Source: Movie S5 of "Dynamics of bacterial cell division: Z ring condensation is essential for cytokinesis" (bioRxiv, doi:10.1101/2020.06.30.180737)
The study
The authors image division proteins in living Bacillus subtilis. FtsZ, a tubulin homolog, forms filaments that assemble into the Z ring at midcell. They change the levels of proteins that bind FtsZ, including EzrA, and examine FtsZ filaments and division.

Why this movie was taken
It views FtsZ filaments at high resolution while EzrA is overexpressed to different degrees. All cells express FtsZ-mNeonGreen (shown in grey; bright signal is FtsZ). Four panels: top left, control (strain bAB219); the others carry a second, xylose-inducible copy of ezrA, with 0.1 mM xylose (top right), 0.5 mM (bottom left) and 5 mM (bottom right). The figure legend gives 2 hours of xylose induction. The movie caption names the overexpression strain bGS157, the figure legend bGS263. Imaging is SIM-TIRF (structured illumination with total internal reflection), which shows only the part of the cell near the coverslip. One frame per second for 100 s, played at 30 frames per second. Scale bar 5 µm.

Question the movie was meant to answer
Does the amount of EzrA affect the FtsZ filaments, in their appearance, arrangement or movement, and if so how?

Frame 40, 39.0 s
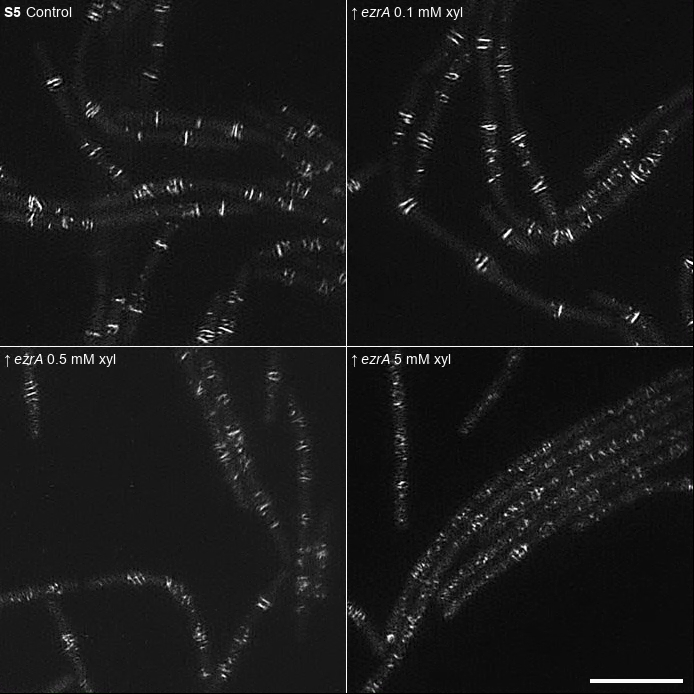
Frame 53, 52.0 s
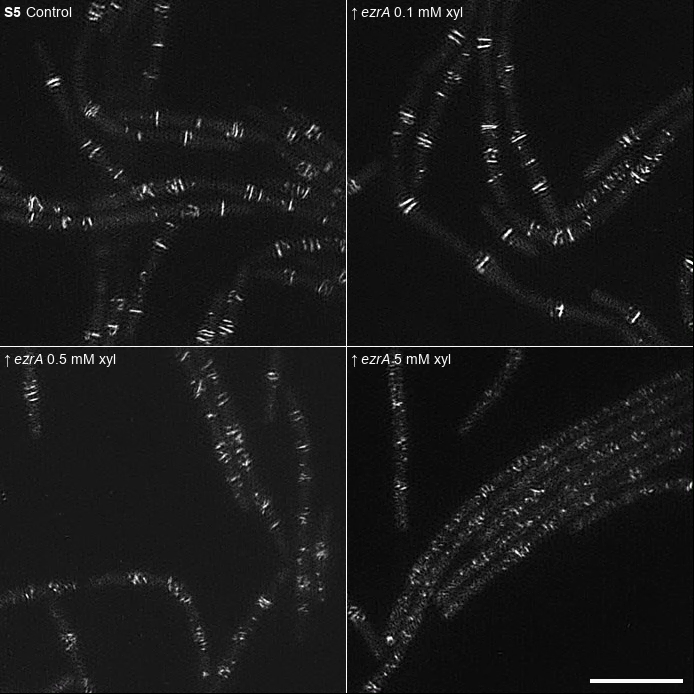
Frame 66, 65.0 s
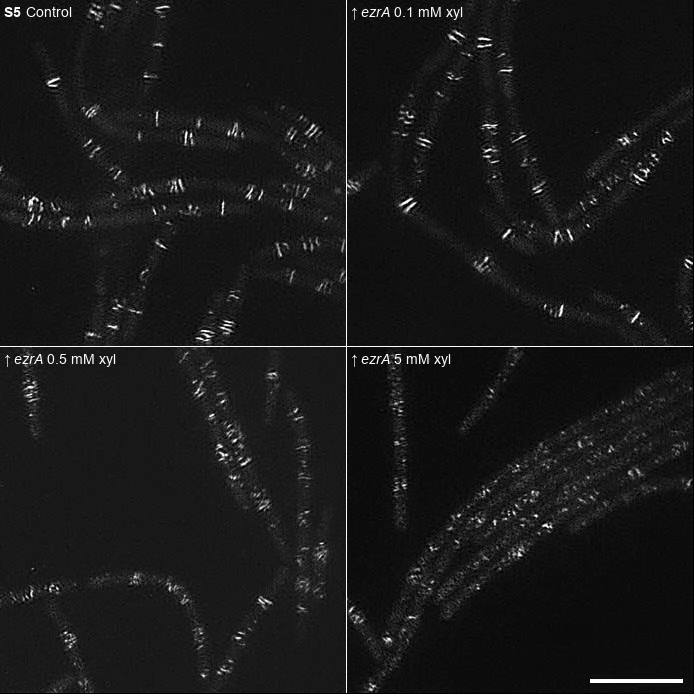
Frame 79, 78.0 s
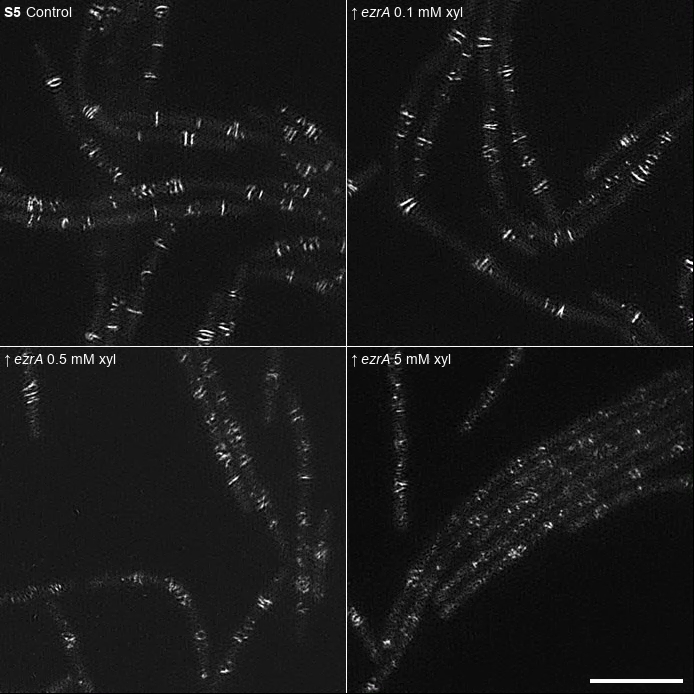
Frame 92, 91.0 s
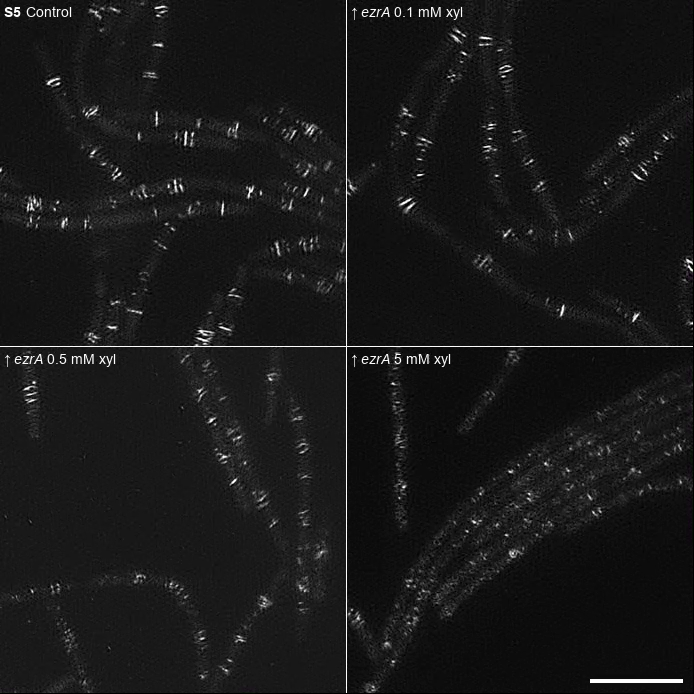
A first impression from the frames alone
Two high-EzrA clusters gain and lose FtsZ in opposite phases, as if sharing a limited pool. Seen, from the notes: the older cluster falls from its peak near 39 s to a minimum at 57-60 s while the second forms from about 46 s and is compact by 58 s. Later the second disperses (about 80-91 s) while the first tightens and is brightest at 85-88 s. Between 66 and 78 s both are strong, so the relation is only partial. Bundle-wide brightness swings would move both the same way. Inference: with assembly restrained by EzrA, two weak sites in one cell may compete for subunits or short filaments. Independent fluctuation of two sites is the simpler alternative.

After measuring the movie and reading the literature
Two flickering FtsZ clusters, no evidence of sharing
Two patches of the division protein FtsZ in EzrA-rich bacteria brighten and fade at partly different times, but their total signal is not opposite overall and patches that cannot share protein swing against each other about as often, so this movie gives no evidence that they compete for a shared supply.

In the panel with most EzrA, two FtsZ clusters sit about 2.1 µm apart on the outer lane of a bundle. Does one gain what the other loses? Two tests that would decide the mechanism cannot be run here: there is no membrane dye to show whether both lie in one cell, and neither was bleached.

Part of the observation is seen. After correcting a 3.5-pixel drift peculiar to this panel, cluster A falls between 40 and 56 s while B rises. The brightest filaments also behave as the reader described later: A's peak at 87 s, when B's have dispersed. Total signal differs. From 56 to 68 s A recovers while B stays high, and after 72 s both decline (correlation +0.90 over 66-91 s, +0.19 over the reader's interval). The sum is not constant. Nor is B new at 46 s: bands sit there from the first frame to about 28-36 s, then a gap and re-occupation.

The main test is against pairs that cannot share subunits, one cluster from this panel and one from the control. For integrated signal 572 of 1,053 are as negative as A and B. For bright pixels 119 are, and 26 match both opposite legs; with 48 neighbouring pairs on view about one is expected by chance, and one, this pair, is found. None of the 48 neighbours reaches -0.5 in integrated signal (3 do with trends removed). Planted opposite swings of ±10-15% were recovered in 70-91% of pairs, so strong exchange would probably show; weak exchange might not.

Some measurements lean the other way. Bright-pixel opposition survives detrending (-0.51). A follows B with an 11 s lag more tightly (+0.94) than 98% of null pairs, which I cannot explain and which was not predicted. In Movie S6, neighbours without FtsZ-binding proteins lean negative (8 of 19 pairs, p about 0.05-0.06 among 28 tests), but not over the whole movie; that strain lacks EzrA, so it cannot support a high-EzrA effect.

I favour independent filament turnover at two zones (inference). Filaments moving at about 29 nm/s cross the thin lit arc in roughly 15-30 s, and published work notes that TIRF gives partial snapshots. The authors infer monomer sequestration but unchanged free FtsZ.

The figures and supplement passages read report no cluster pairs. Competition between rings is already inferred in minD mutants, over hours. This single pair adds no evidence for it.

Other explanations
1. Competition for a shared subunit pool: about 7%. For: opposite first swing of similar size (A -10.6, B +7.7 grey levels), bright-pixel r -0.47, and Fig. S1E's legend reports that more FtsAZ makes more filaments, so polymer amount does depend on FtsZ supply. Against: r +0.90 in the second half, sum not conserved, 0 of 48 neighbour pairs at r <= -0.5, same-lane pairs no more opposed than side-by-side ones (0 of 9 versus 0 of 42). One cell is not shown: diffuse floor is about 22.7 between A and B versus 24-26 beside them, with larger steps elsewhere (about 66-72 and 192-198 px along the lane); a septum is not excluded. Monomers cross 2 µm in about a second (established knowledge), so a pool should couple all sites in a cell.
2. Illumination depth or cell rolling with the 3.5 px drift: about 8%. For: only this panel drifts so far. Against: opposite changes at two sites of one lane need twisting; no z data, so untested.
3. Direct filament movement from A to B: about 3%. No kymograph track joins them; B re-forms in place.
4. Bleaching, saturation, compression or display scaling alone: about 2%; bundle signal is smooth and changes are local.

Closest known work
Nearest: PMC7078482 (passages read; Yu et al. 2020): several Z rings per compartment in B. subtilis minD mutants are inferred to compete for newly made FtsZ. Same: sites competing for FtsZ. Differs: persistent rings, 2 min intervals over hours, minD mutant; no second-scale opposite phase.
PMC7858058 (passages read): in noc mutants FtsZ splits from one ring and migrates to the next site. Differs: visible migration over minutes, none seen here.
PMC8079713 (passages read): nascent Z rings are sparse, transient filaments over a wide zone and TIRF gives only partial snapshots. Closest to the simpler explanation; EzrA not overexpressed.
PMC4113482 (passages read): EzrA inhibits FtsZ assembly and keeps the medial ring dynamic; no time-resolved cluster pairs found in those passages.
Left as new: nothing established; second-scale opposite exchange would be new but is not supported here.

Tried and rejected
Uncorrected fixed discs (sign changes with radius because of drift). Lagged correlation (negative extreme -0.82 reached by 22% of null pairs; positive extreme +0.94 by 2%). Most negative 27 s window: A-B -0.91, as negative in 12% of neighbour and 17% of distant pairs of the panel, so a strong opposite stretch is not rare. Detrending: integrated first leg -0.51 becomes +0.29 in lane boxes but -0.42 from -0.31 in discs (262 of 1,053 null pairs as negative); bright-pixel first leg becomes +0.21, second leg -0.52. Detrending a single swing is not informative. Diffuse floor as septum marker (inconclusive). Shift test of neighbour medians in 7 fields, 2 metrics, 2 detrendings: lowest p 0.05-0.06, in ΔZBPs, not 5 mM (p 0.48-0.87); uncorrected for 28 tests.

